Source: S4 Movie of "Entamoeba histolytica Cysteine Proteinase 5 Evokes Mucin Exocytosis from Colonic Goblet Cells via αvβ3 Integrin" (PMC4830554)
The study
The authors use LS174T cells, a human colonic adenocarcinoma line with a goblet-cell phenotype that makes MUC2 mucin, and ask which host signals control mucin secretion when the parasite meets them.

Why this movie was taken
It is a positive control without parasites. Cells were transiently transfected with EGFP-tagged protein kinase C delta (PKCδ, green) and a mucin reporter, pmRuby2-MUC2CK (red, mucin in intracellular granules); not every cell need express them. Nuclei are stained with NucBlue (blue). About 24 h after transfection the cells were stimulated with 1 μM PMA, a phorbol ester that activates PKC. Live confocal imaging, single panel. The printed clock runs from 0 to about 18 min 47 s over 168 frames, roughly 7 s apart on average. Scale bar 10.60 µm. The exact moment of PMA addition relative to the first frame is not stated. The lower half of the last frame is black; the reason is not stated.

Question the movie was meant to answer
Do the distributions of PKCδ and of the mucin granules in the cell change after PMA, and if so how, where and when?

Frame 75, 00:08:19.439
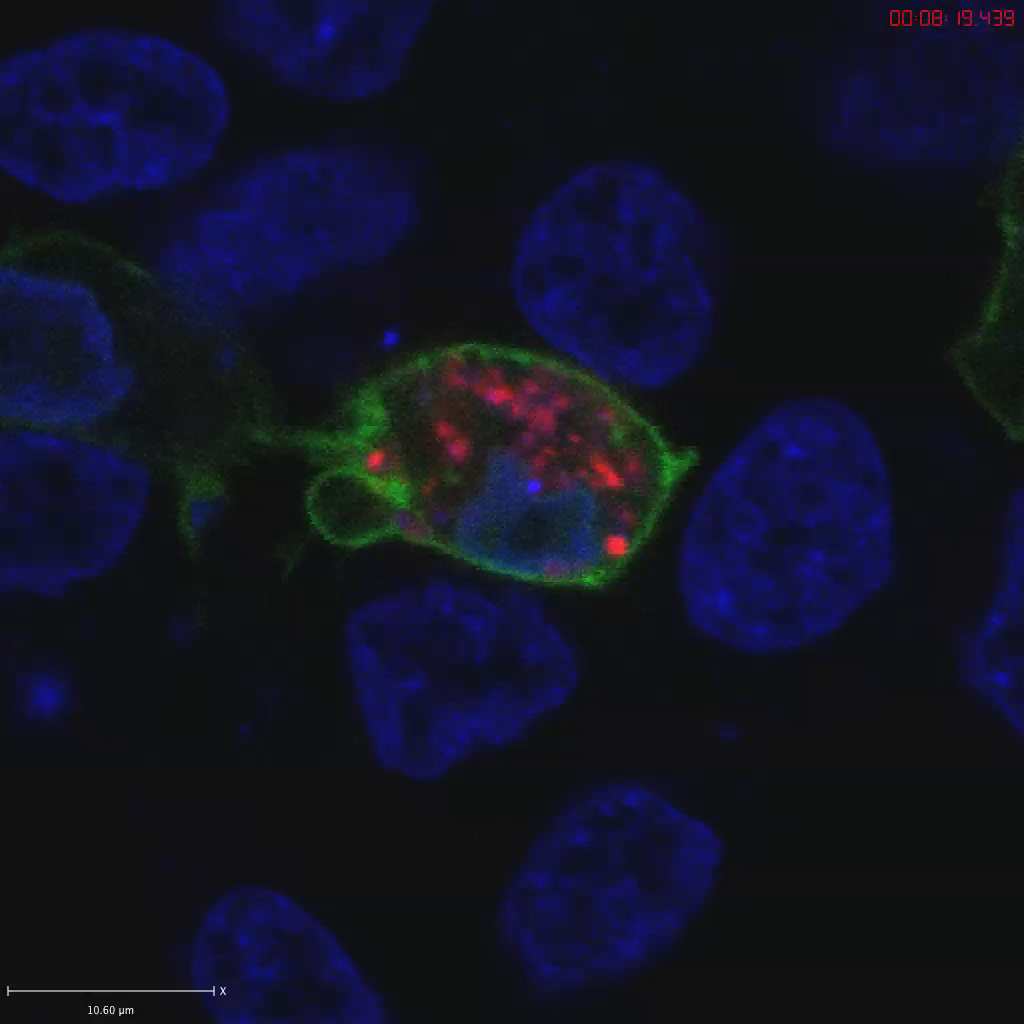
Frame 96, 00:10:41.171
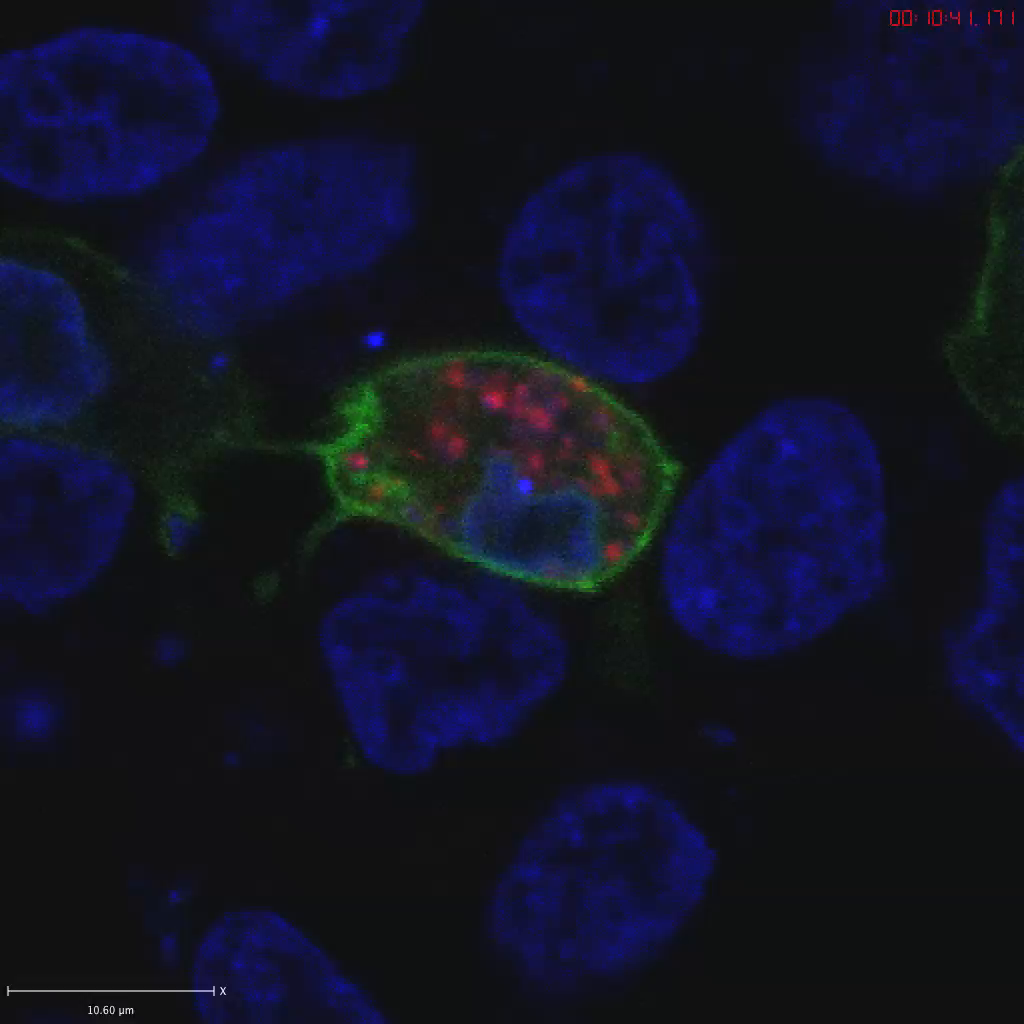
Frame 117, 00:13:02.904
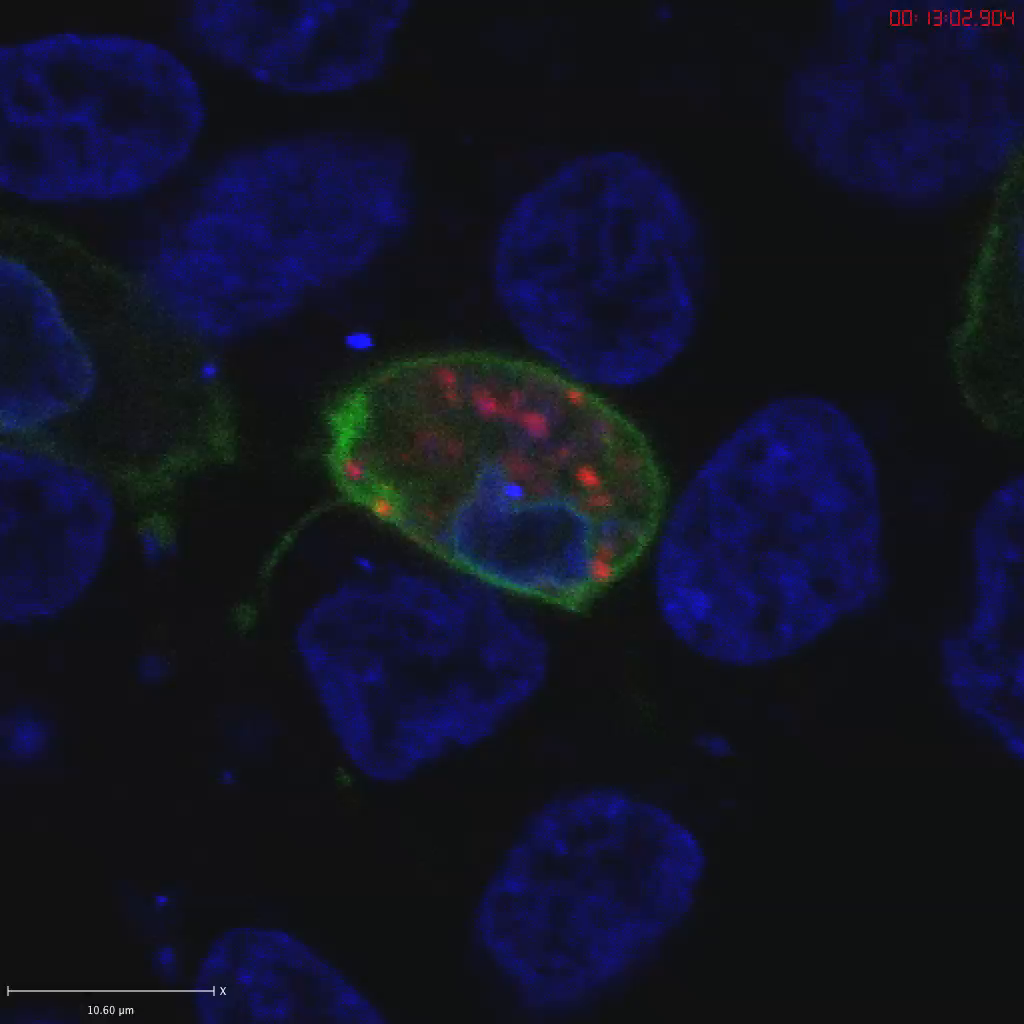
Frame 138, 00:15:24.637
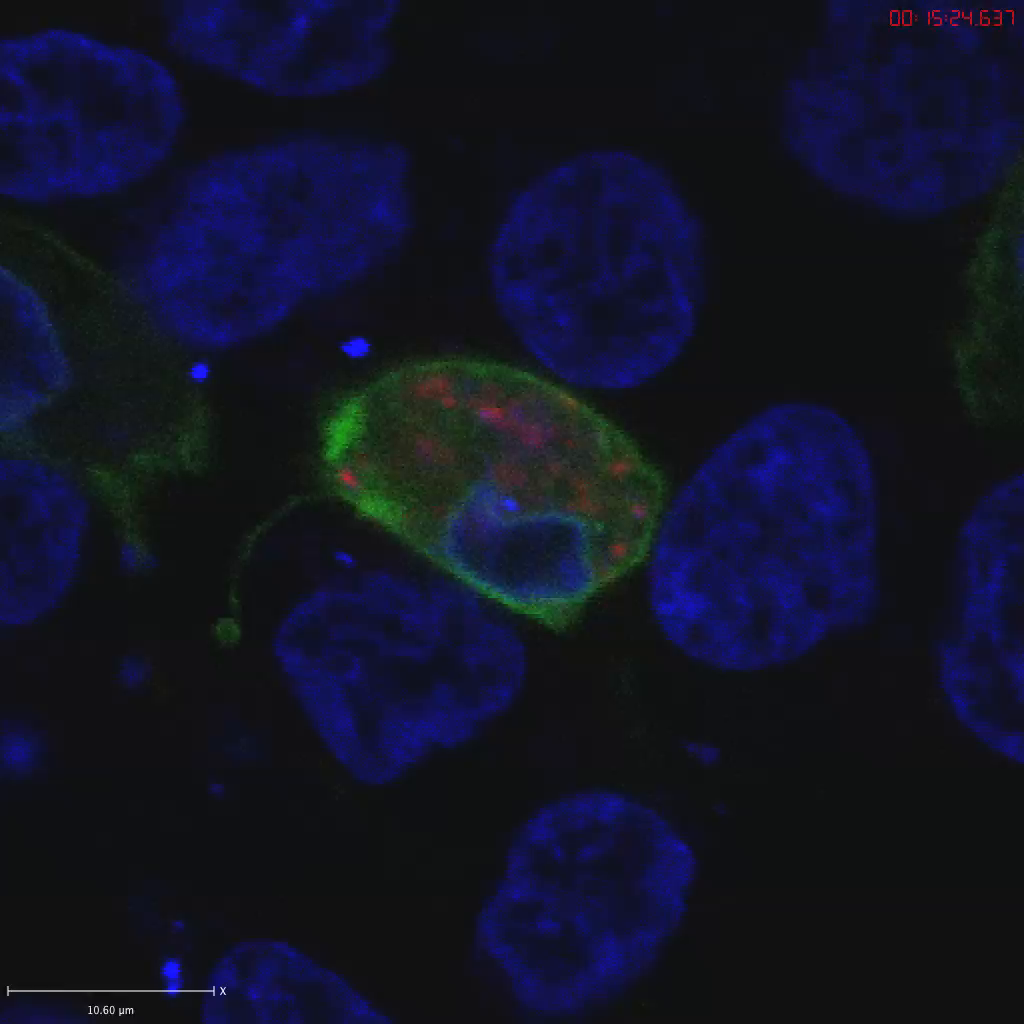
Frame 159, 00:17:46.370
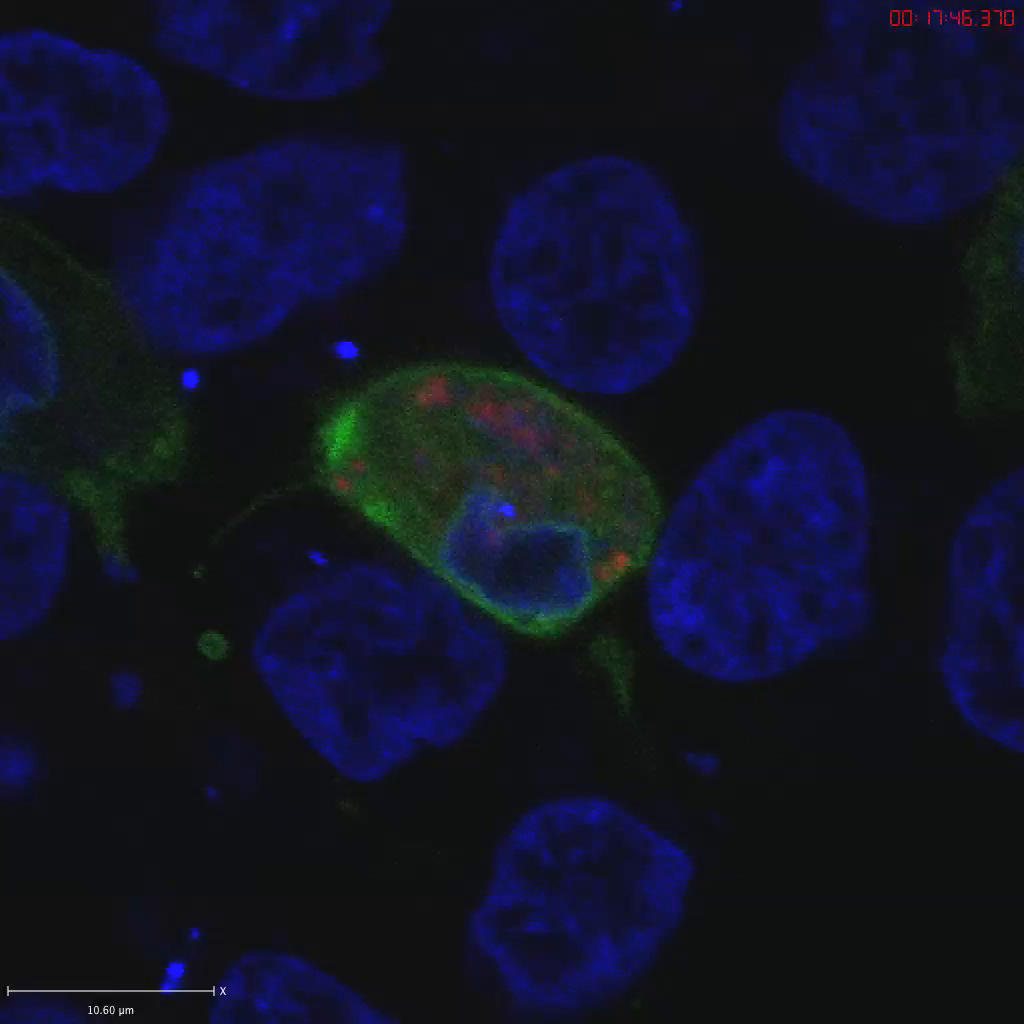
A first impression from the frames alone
PKCδ reaches the nuclear envelope minutes after the plasma membrane while the nuclear interior empties. In both cells the nucleus keeps its PKCδ while the surface rim forms. A PKCδ outline then appears on the nucleus and the interior darkens to the end. C1 domains are known to bind PMA-loaded membranes, so slow PMA partitioning into internal membranes could explain the order. The unusual part is that the nuclear pool is spared first and then drained. It may be captured on the inner envelope face or exported, and this late pool could have its own substrates.

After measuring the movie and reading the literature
Kinase reaches the nuclear envelope after plasma membrane
In both cells that could be followed (2 of 2, one movie), fluorescent PKCδ left the cytoplasm for the cell surface first, and some four to five minutes later the nucleus had half emptied and a bright line was forming on its envelope; both destinations are already known for this drug and protein, and the cause of the delay is untested here.

What cannot be settled comes first. The movie has no vehicle, EGFP-only or C1-mutant control, no z-stack, no bleaching and no stated time of PMA addition. It can show where PKCδ goes and in what order, not why.

The order is real in 2 of 2 cells that could be followed. In the granule-rich cell, cytoplasmic PKCδ falls from 29 to 18.5 units between 4.7 and 6.5 min while a surface rim forms; the nucleoplasm loses only about a tenth, 24.1 to 21.5. The nucleus is briefly brighter than its cytoplasm. It then drains to about 12 by 12-13 min as a line on its outline grows from 26 to 43. At 11.9 min the line reads 38, against 22 outside and 12 inside. In the fainter neighbour the cytoplasm falls from 7.3 to 3.3 by 3.7 min with the nucleus flat near 11.5; the nucleus then falls to 3.3 and the rim rises to 16.

In the main cell the simple artefacts fail: total green does not fall, NucBlue in the same core is steady, and untransfected nuclei have no green outline. The neighbour lacks separate controls and drifts out of view. The opening minutes of the main cell are spoiled by a refocus, so I make no claim about them.

The proposed mechanism is only partly supported. In the main cell, nuclear loss and rim excess coincide (9.5 and 10.0 min), which would suit direct capture at the envelope. In the neighbour the nucleus is half empty at about 7.6 min but the rim half risen only at about 10 min, and the cytoplasm brightens meanwhile, which suits export and rebinding. The capture sign is thus 1 of 2, and I lowered its probability. Inner-face binding and special substrates have no evidence here.

The other three movies use amoebae, not PMA, so they cannot test repetition. By eye, none has a clear late ridge, although S3 has faint nuclear outlines from the start and one ambiguous rounded body. The source paper reports only rapid movement from cytoplasm to plasma membrane, and Fig 5 has no live PMA panel.

The destinations are known: PMC6153940 summarises earlier work in which TPA, the same compound, takes PKCδ-GFP to the plasma membrane and nuclear envelope. The primary papers were not available, so they may already contain the delay. What remains is the spared-then-drained nucleus in a goblet-like cell: a new case of a known kind. Nuclear bleaching with a lamin marker, and a C1-dead mutant, would decide source and cause.

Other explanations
(1) Nuclear export, with rebinding from the cytoplasm to outer envelope/ER: about 45%, at least as good as capture. For: in the neighbour the cytoplasm rises (3.3 to 7.2) while the nucleus drains and before the rim is half risen; in the main cell cytoplasm rises 18.5 to 31-34 by the end. Against: in the main cell the cytoplasmic midpoint (14.5 min) is five minutes after the drain, and that rise is too large in this plane to come from the nucleus alone; plasma-membrane edge sum falls 621,000 to 519,000 meanwhile, so much may come from the surface or other planes. (2) Thin cytoplasmic shell around an excluded nucleus: such a line exists between two nuclei at frames 1-20, but the late rim exceeds interior and adjacent cytoplasm; about 5%. It cannot be fully excluded without z. (3) Shape or focus change: the main cell flattens and its nucleus indents; stable NucBlue and stable nuclear area from frame 59 argue against for the main cell, and the neighbour supports the order only; about 8%. (4) Bleaching, bleed-through, display scaling: rejected for the main cell, under 3%. (5) Caspase cleavage or toxicity: no condensation seen; untested. Numbers for (1) and capture are shares of the source question; (2)-(4) are rivals to the ridge and drain themselves.

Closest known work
Nearest opened: PMC6153940 (passages). It states that TPA (= PMA) recruits PKCδ-GFP predominantly to the plasma membrane and nuclear envelope in HEK293 cells, citing Hui 2014 and Kang & Walker 2005, and that in CHO cells TPA sends it mainly to the plasma membrane and bryostatin to the nuclear membrane (Wang 1999). Same: protein, tag, ligand, both destinations. Left as possibly new: the nucleoplasm largely spared during the surface step and then drained, in a goblet-like cell (2 of 2 cells). Wang 1999 and Hui 2014 were not found in the open set and not read; they may already show this. That Wang 1999 describes slower nuclear-membrane arrival is my recollection, a lead only. PMC10662334 (opened): propofol sends PKCδ-GFP to plasma membrane and Golgi in HeLa; different drug and destination. PMC9110374 (opened): C1δ structure. PMC10002858, PMC3749120, PMC6465381 (opened): background. PMC7619396 (abstract only): diacylglycerol at the inner nuclear membrane in fission yeast.

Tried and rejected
For the main cell: bleaching, focus loss, NucBlue bleed-through and a thin cytosol shell as main cause. Against my own first reading: capture was rated too high; re-reading a check shows the neighbour's rim lagging its nuclear drain by about 2.5 min with cytoplasm rising early, and the main-cell correlation drops from -0.98 to -0.51 on differences. Discarded: automatic neighbour mask (wrong regions); main nucleus mask of a check, which spilled into an adjacent nucleus from frame 85 (areas and nucleoplasm means not used; its rim profiles exclude the cell edge and agree with). A check returned nothing. Inner versus outer envelope not resolvable against a diffuse DNA dye. Not run: separate bleaching/focus control and sigmoid fits for the neighbour; measured nuclear profiles in S1-S3.

